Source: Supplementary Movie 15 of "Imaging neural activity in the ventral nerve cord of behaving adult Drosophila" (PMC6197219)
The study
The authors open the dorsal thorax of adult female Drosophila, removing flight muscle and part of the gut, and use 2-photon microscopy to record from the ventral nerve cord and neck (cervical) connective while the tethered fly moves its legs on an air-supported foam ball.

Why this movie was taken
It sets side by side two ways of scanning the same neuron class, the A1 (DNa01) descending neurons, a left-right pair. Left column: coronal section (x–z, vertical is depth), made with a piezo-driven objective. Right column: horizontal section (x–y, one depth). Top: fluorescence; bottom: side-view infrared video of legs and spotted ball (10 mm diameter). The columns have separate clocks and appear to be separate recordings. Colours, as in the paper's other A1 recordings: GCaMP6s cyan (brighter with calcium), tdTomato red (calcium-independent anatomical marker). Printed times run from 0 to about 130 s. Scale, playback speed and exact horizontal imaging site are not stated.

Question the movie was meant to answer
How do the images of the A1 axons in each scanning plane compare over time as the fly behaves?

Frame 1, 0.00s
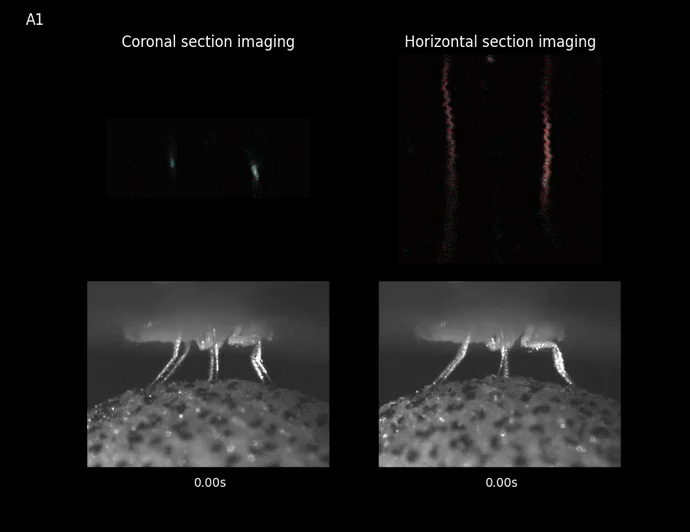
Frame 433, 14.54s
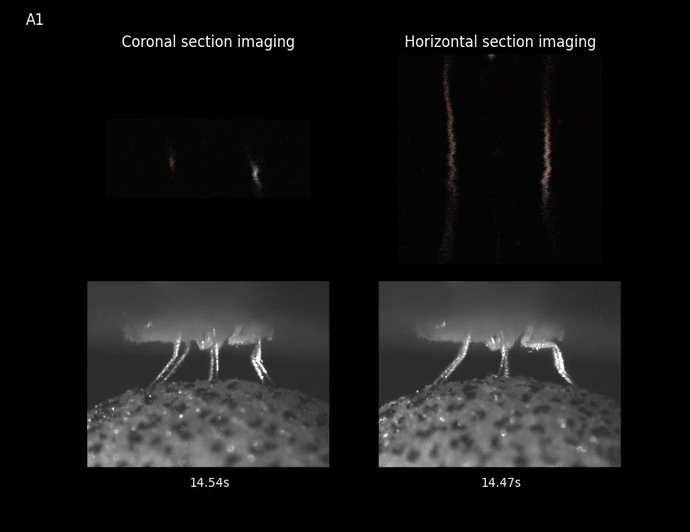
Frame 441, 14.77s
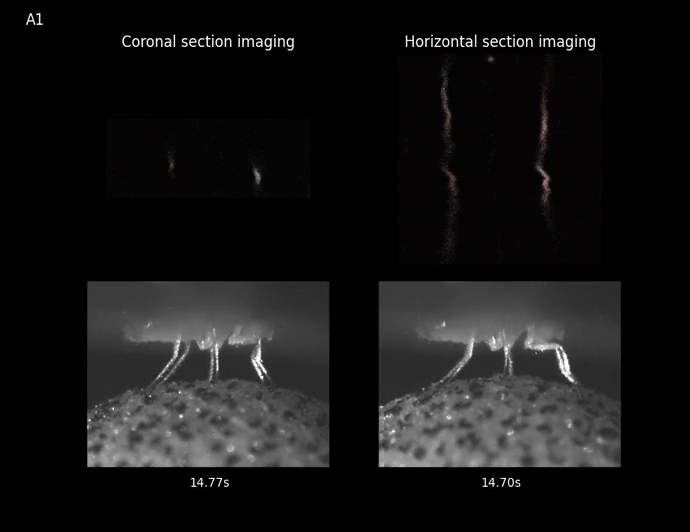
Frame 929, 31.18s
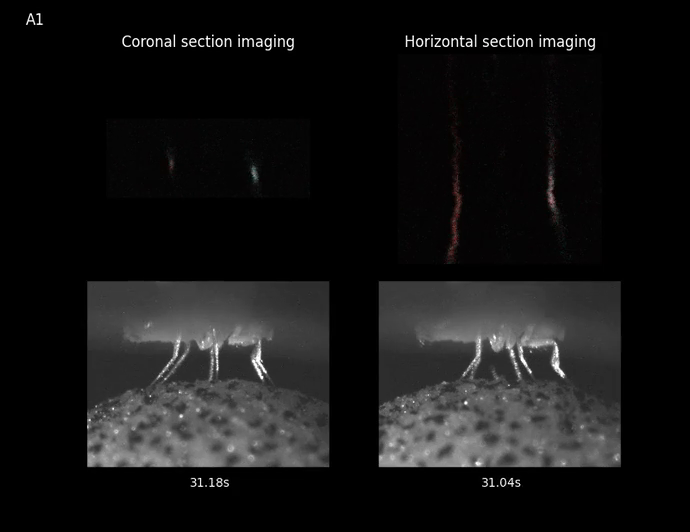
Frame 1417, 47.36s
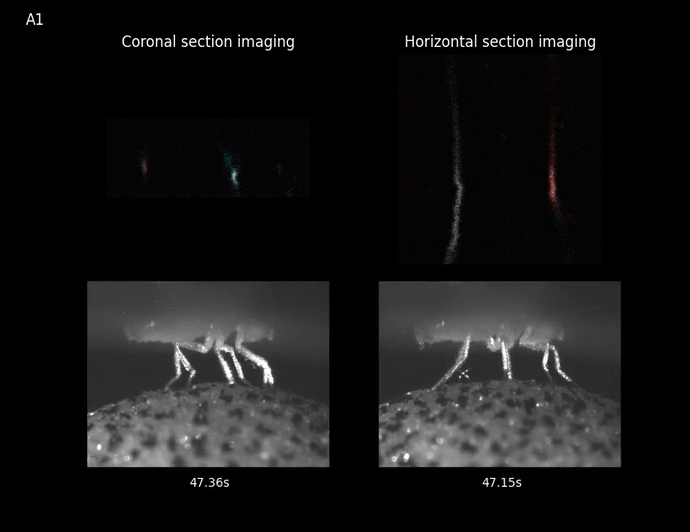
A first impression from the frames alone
One A1 axon gains calcium for seconds before walking starts. Seen: after the push at about 14.7 s, one axon's GCaMP6s/tdTomato ratio falls back while the other's climbs to balance by about 18.4-18.7 s. The legs are planted apart from a brief shift near 17.6 s. The climbing axon is strongly GCaMP6s-rich along its length at 22.17 s, as legs lift. Known: GCaMP6s lags spiking, so the drive began even earlier than the visible rise. Inference: the slow one-sided climb could be a preparatory or subthreshold steering drive, or tonic drive linked to the small posture change, rather than a command time-locked to steps. One bout cannot separate these.

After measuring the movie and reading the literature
Steering neuron's calcium steps up before one walk
In one fly, calcium in one of a pair of steering nerve fibres rose by about half over the seven seconds before a walk, in steps around two small body shifts; a rise of this kind was detected before only 2 of 13 walks that followed at least five seconds of standing.

A1 (DNa01) neurons are a pair of descending cells that help a walking fly steer. The first reader saw calcium in one axon climb for seconds before a walk. I measured the green-to-red ratio along each axon, and ball and leg motion.

The cause cannot be tested in this material, and the general form of the claim failed: a rise of this kind preceded only 2 of 13 walks that began after at least five seconds without walking (2 of 5 horizontal, 0 of 5 coronal, 0 of 3 in Supplementary Movie 11). The coronal signal is noisy enough to hide a rise of this size, so those five are weak evidence.

The observation itself holds. Both axons were near 0.68 until about 13 s. The image-left axon rose to about 1.03 just before the walk at 20.05 s and 1.6 during it; its partner rose briefly to 0.8 and returned to 0.69. The rise is seen along the whole axon and under nine measurement choices. It is calcium, not focus or bleaching.

The climb is stepped. The ball jerked at 14.7 s and the front legs changed position at 17.5-18 s; the left ratio stepped at each and levelled between. Across eight isolated twitches in this recording, the left axon stepped beyond its quiet range in five, the right in two. The other pre-walk rise, at 38-40 s, also began at a twitch. But movement does not explain everything: both axons had begun to rise before the 14.7 s jerk, and three twitches gave no left step.

I favour activity that steps up around small movements or posture changes and persists while the fly stands (about 50%, inferred). Latent steering drive is close behind (about 35%): in both pre-walk rises the axon that rose dominated the walk that followed. The twitch could equally be an effect of the neuron.

In Movie 11, where speed is plotted, the leading axon usually rises within the last second before movement, once from about two seconds before. Sparse, interpolated sampling limits this timing.

The source paper reports A1's link to walking and turning, shows raised levels between bouts (Fig. 5c) and left-right independence (Supp. Fig. 5c), and says it cannot establish order; it does not discuss this episode. The nearest work, PMC12279373, shows latent steering signals in immobile flies for DNa02 and odour responses in DNa01. What is left as new is two spontaneous, movement-confounded rises in one animal. A test would align DNa01 to posture shifts that do and do not lead to walking, across many flies.

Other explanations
(1) Latent or preparatory steering drive during standing (about 35%). For: both rises (20 s, 40 s) were in the axon that dominated the next walk (after onset left +0.46 and +0.54, right +0.04 and -0.30); the rise began before the first jerk; latent drive is known in DNa02. Against: no rise in 3 of 5 horizontal onsets (76.7, 92.3, 108.6 s) although left rose +0.55 after the 108.6 s onset and right +0.34 after 92.3 s; 0 of 5 coronal (weak test; left +0.077 at 100.6 s is inside the null); in Movie 11 the rises are late, in the last 0.5-1 s, with one exception starting about 2 s before (34.4 s: right -3 -> 9 -> 26 %). (2) General arousal (about 8%). For: the bilateral foot at 13-14.5 s, and both axons rising before the 40.1 s walk (right +0.072, above its 0.066 limit). Against: the right axon fell back by 17 s. (3) Focus, motion, bleaching or display artefact (about 4%): the axons diverge, the signal is red-normalised and robust. (4) Unmarked air puff (about 3%): paper says puffs were occasional; walk onsets at 20.05 and 40.1 s coincide with ~10 s image blips, but the blips occur in background and in both panels at the same movie frames, so look like video key-frame refresh. A puff off camera cannot be excluded.

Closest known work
Nearest: PMC12279373 (opened, passages). Same: DNa01 and DNa02 increase firing just before steering; DNa02 rises ~250 ms before movement onset and responds to lateralised odour in immobile flies ('latent steering drives', with undetected posture change acknowledged); DNa01 responds asymmetrically to lateralised odour. Differs: immobility analysis is for DNa02, and leads are fractions of a second. Left as new: a spontaneous, seconds-long, one-sided DNa01 calcium rise and plateau in a standing fly, seen twice in one animal. PMC12778575 (opened, passages): DNa01 calcium right-left difference follows rotation; walking and non-walking compared; no such rise in passages read. PMC6197219 (source, opened). PMC9605690 (opened, passages): population turn encoding; nothing on DNa01 before onset in passages read. PMC10168698 and PMC7047666 seen in searches only.

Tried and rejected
Artefact from focus, bleaching, saturation, ROI or background: rejected. Ten-second external stimulus: judged video refresh. A regular multi-second ramp before walks: not supported (2 of 13), with the coronal part weak. A purely movement-triggered response: also not supported alone (pre-jerk rise, 3 of 8 twitches without a left step). My first draft counted onsets that followed a walk by under 5 s (48.0, 56.0, 53.9, 61.3 s), where decay masks any rise; these are now left out. Null windows overlap, so no p value is claimed. In a check's plot both axons came out in one colour; I used the printed numbers.

